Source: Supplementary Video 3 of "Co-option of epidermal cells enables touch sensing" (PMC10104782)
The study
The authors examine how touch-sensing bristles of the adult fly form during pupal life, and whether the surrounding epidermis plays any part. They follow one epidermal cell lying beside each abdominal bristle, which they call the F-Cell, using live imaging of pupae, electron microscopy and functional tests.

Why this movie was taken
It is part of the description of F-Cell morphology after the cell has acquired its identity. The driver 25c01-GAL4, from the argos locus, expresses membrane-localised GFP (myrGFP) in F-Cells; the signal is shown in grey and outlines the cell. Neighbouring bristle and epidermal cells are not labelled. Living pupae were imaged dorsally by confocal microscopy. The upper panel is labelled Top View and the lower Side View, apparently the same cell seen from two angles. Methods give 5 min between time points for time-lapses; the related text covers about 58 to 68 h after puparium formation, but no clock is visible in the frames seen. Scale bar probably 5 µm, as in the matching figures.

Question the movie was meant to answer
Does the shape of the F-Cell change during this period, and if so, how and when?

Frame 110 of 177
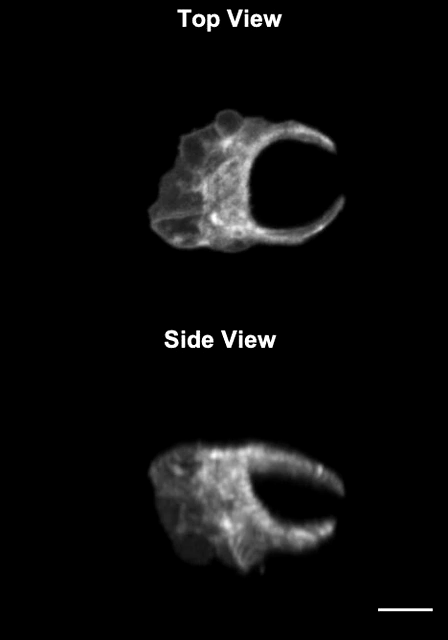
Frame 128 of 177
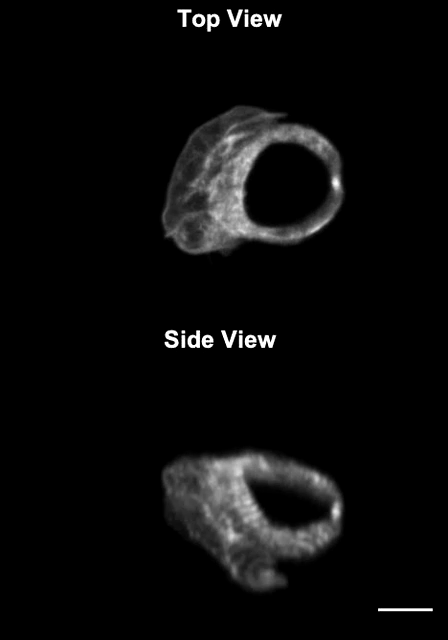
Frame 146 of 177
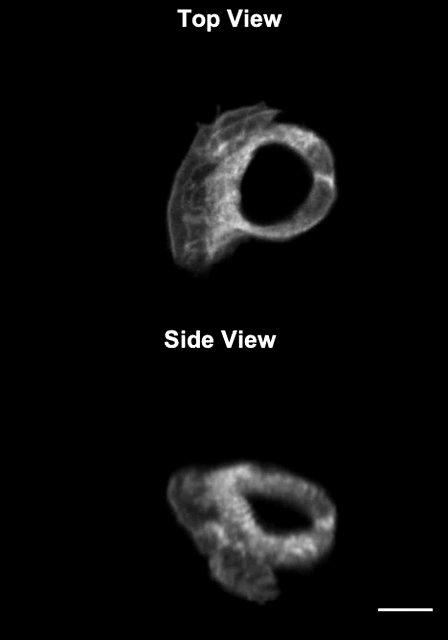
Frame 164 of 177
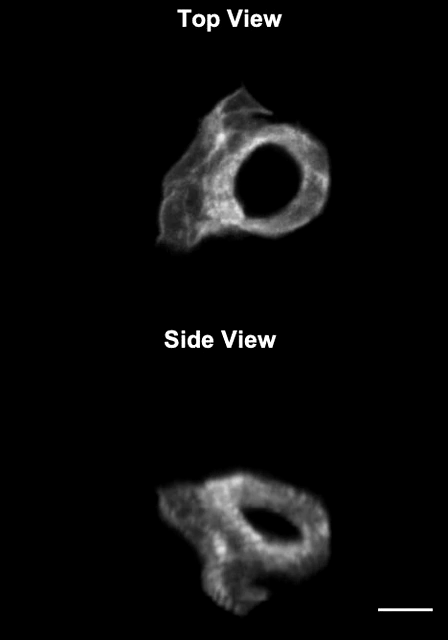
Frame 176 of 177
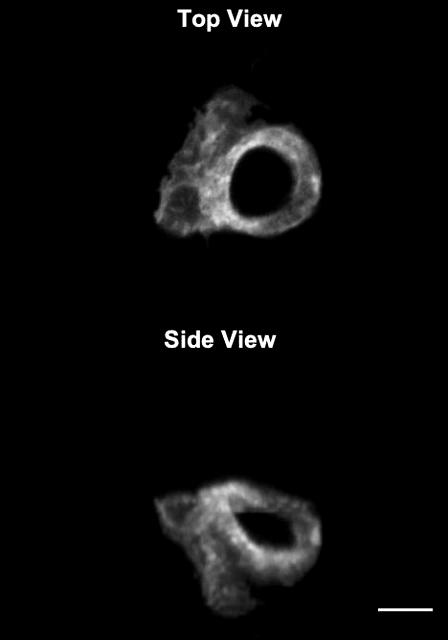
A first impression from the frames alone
A single cell holds itself closed with a lasting, remodelling self-contact seam. Seen: after closure a myrGFP-rich spot appears at the meeting point. It lengthens into a line across the wall, then becomes curved and fainter, leaving a compact spot at the outer edge that is still present at frame 176, about 50 frames after closure. Known: wrapping cells in other systems can keep a self-junction or remove it by fusing with themselves. Inference: the F-Cell probably keeps an autocellular junction whose interface becomes oblique, so the tips overlap rather than butt together. The outer-edge bias suggests that the junction is not uniform across the wall. Slow or partial fusion that leaves a membrane remnant is the main alternative.

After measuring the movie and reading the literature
Ring-shaped cell keeps a seam after closing
In the one filmed fly skin cell, a bright membrane line appears where its two arms close into a ring around a touch bristle, then tilts and is lost on the inner side while a bright mark stays on the outer rim for about four hours or more.

What cannot be tested comes first: these data hold no junction marker, no photobleaching, no raw EM through the meeting point and no second filmed cell. A lasting junction is therefore an inference from membrane label in one cell (1 of 1).

The F-Cell is an epidermal cell that closes into a ring round a bristle's socket cell. What is seen where its arms meet is clear. The tips touch at frames 123-124, nothing bright is present until 126, and a spot appears at 127 and peaks at 128 at 2.5 times the neighbouring wall. As the wall thickens from about 12 to 28 pixels, the spot becomes a line across it. Its inner and outer ends then separate progressively, from 0.3 to 10.9 degrees by frames 162-166. The inner line weakens from about 152 and is lost from about 167 in a fit that follows the tilt. The simpler fixed-angle measure put this earlier because the tilted line had left its window. The outer mark stays above the brightest wall control in 50 of 50 frames, and 48 of 50 in the side view of the same stack. A splice or heavy clipping does not explain it.

The best reading is a self-contact that becomes oblique, with a more stable outer zone. Tilting before loss favours overlap. Against it, the inner line does disappear, a faint inner band then crosses the seam, and the arms' brightness difference narrows unevenly. Partial self-fusion from the socket side would give the same picture. In ten late frames the whole-wall search found another part of the wall brighter than the seam. So 'holds itself closed with a lasting seam' holds for the outer-rim mark only, and 'holds closed' is untested.

No repeat was possible: the movies available show EM or nuclei. The one 70 h clonal ring shows no clear seam, nor does the 68 h EM rendering, though neither would be expected to resolve one.

The paper reports encirclement by 68 h, and its Fig. 4c panel from this same video contains the spot without comment. The nearest known case I opened is the nematode excretory pore and duct, where cells wrap, join themselves, and keep or fuse the seam; epidermal sheaths sealed by likely autotypic junctions are also known. What remains new is the inner-to-outer difference in one fly F-Cell. Raw 68 h EM slices through the meeting point could show whether two membranes remain.

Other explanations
1) Delayed or partial self-fusion from the socket-cell side, leaving an outer remnant (about 30%). For: inner line lost from about 167 and not seen again; inner band across the seam late; arm brightness difference narrows. Against: the line tilts before it is lost, and the outer mark changes little over 50 frames. Membrane label cannot decide. Immediate complete fusion at closure is unlikely given the wall-crossing line at 127-150.

2) Folds, vesicles or debris trapped at the tips, no paired membranes (about 10%). For: first and last signals are compact spots. Against: a continuous line across the wall at about 136-158.

3) Non-adhering tips at different depths, seen in projection (about 4%). For: all views are projections. Against: maximum projection does not sum overlapping sheets, and the mark is absent during first contact.

4) Imaging artefact (about 1%). Against: no splice, little clipping, mark stays within about -2 to -10 degrees, controls lower. Side-view stripes look like axial sampling and were not used.

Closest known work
Nearest: PMC5931541 (opened in passages). C. elegans excretory pore and duct cells each wrap and make a self-contact with an auto-junction; the pore keeps it, the duct auto-fuses within about an hour through EGF-Ras-ERK and AFF-1. Same: a single cell wraps and meets itself, then keeps or removes the seam. Differs: nematode tube with junction markers and EM; here a fly epidermal cell around a socket cell, membrane label only.

PMC6450671 (opened in passages): fly and zebrafish epidermal sheaths round sensory neurites, likely sealed by autotypic junctions. Same: epidermal sealing to itself in a sensory setting. Differs: sheath round a neurite, not two arms closing round a cell.

PMC2409322 (opened in passages): abdominal bristle development; passages read mention no such ring.

PMC10104782 (source, opened): reports encirclement only.

Left as new: in one F-Cell, a wall-crossing contact that tilts and is lost inside while a rim mark stays. Searches on tracheal tubes and nematode glia were read as titles and openings only.

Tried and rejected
- Peak search over +/-50 degrees locked onto the upper arm in 10 late frames; replaced by a narrower window with 8 controls. The seam angle was chosen at its maximum in that window, which favours the seam slightly; the control is the maximum of 8 positions, which offsets this.
- Fixed-angle inner contrast was first used to date inner loss at 152-166; rejected as confounded by tilt, replaced by the free-position fit, giving loss from about 167.
- Inner fits after 167 and innermost-quarter fits after 147: too weak or broad, no angle claimed.
- Pre-closure centre was unreliable; ratios before 123 are not used.
- Arm brightness as a fusion test: narrows unevenly, cannot decide.
- EM renderings and clonal rings as tests of a seam: none seen (0 of 1 each), but not suited to show an internal membrane.
- Photobleaching, junction markers, raw 68 h EM: not in the material.

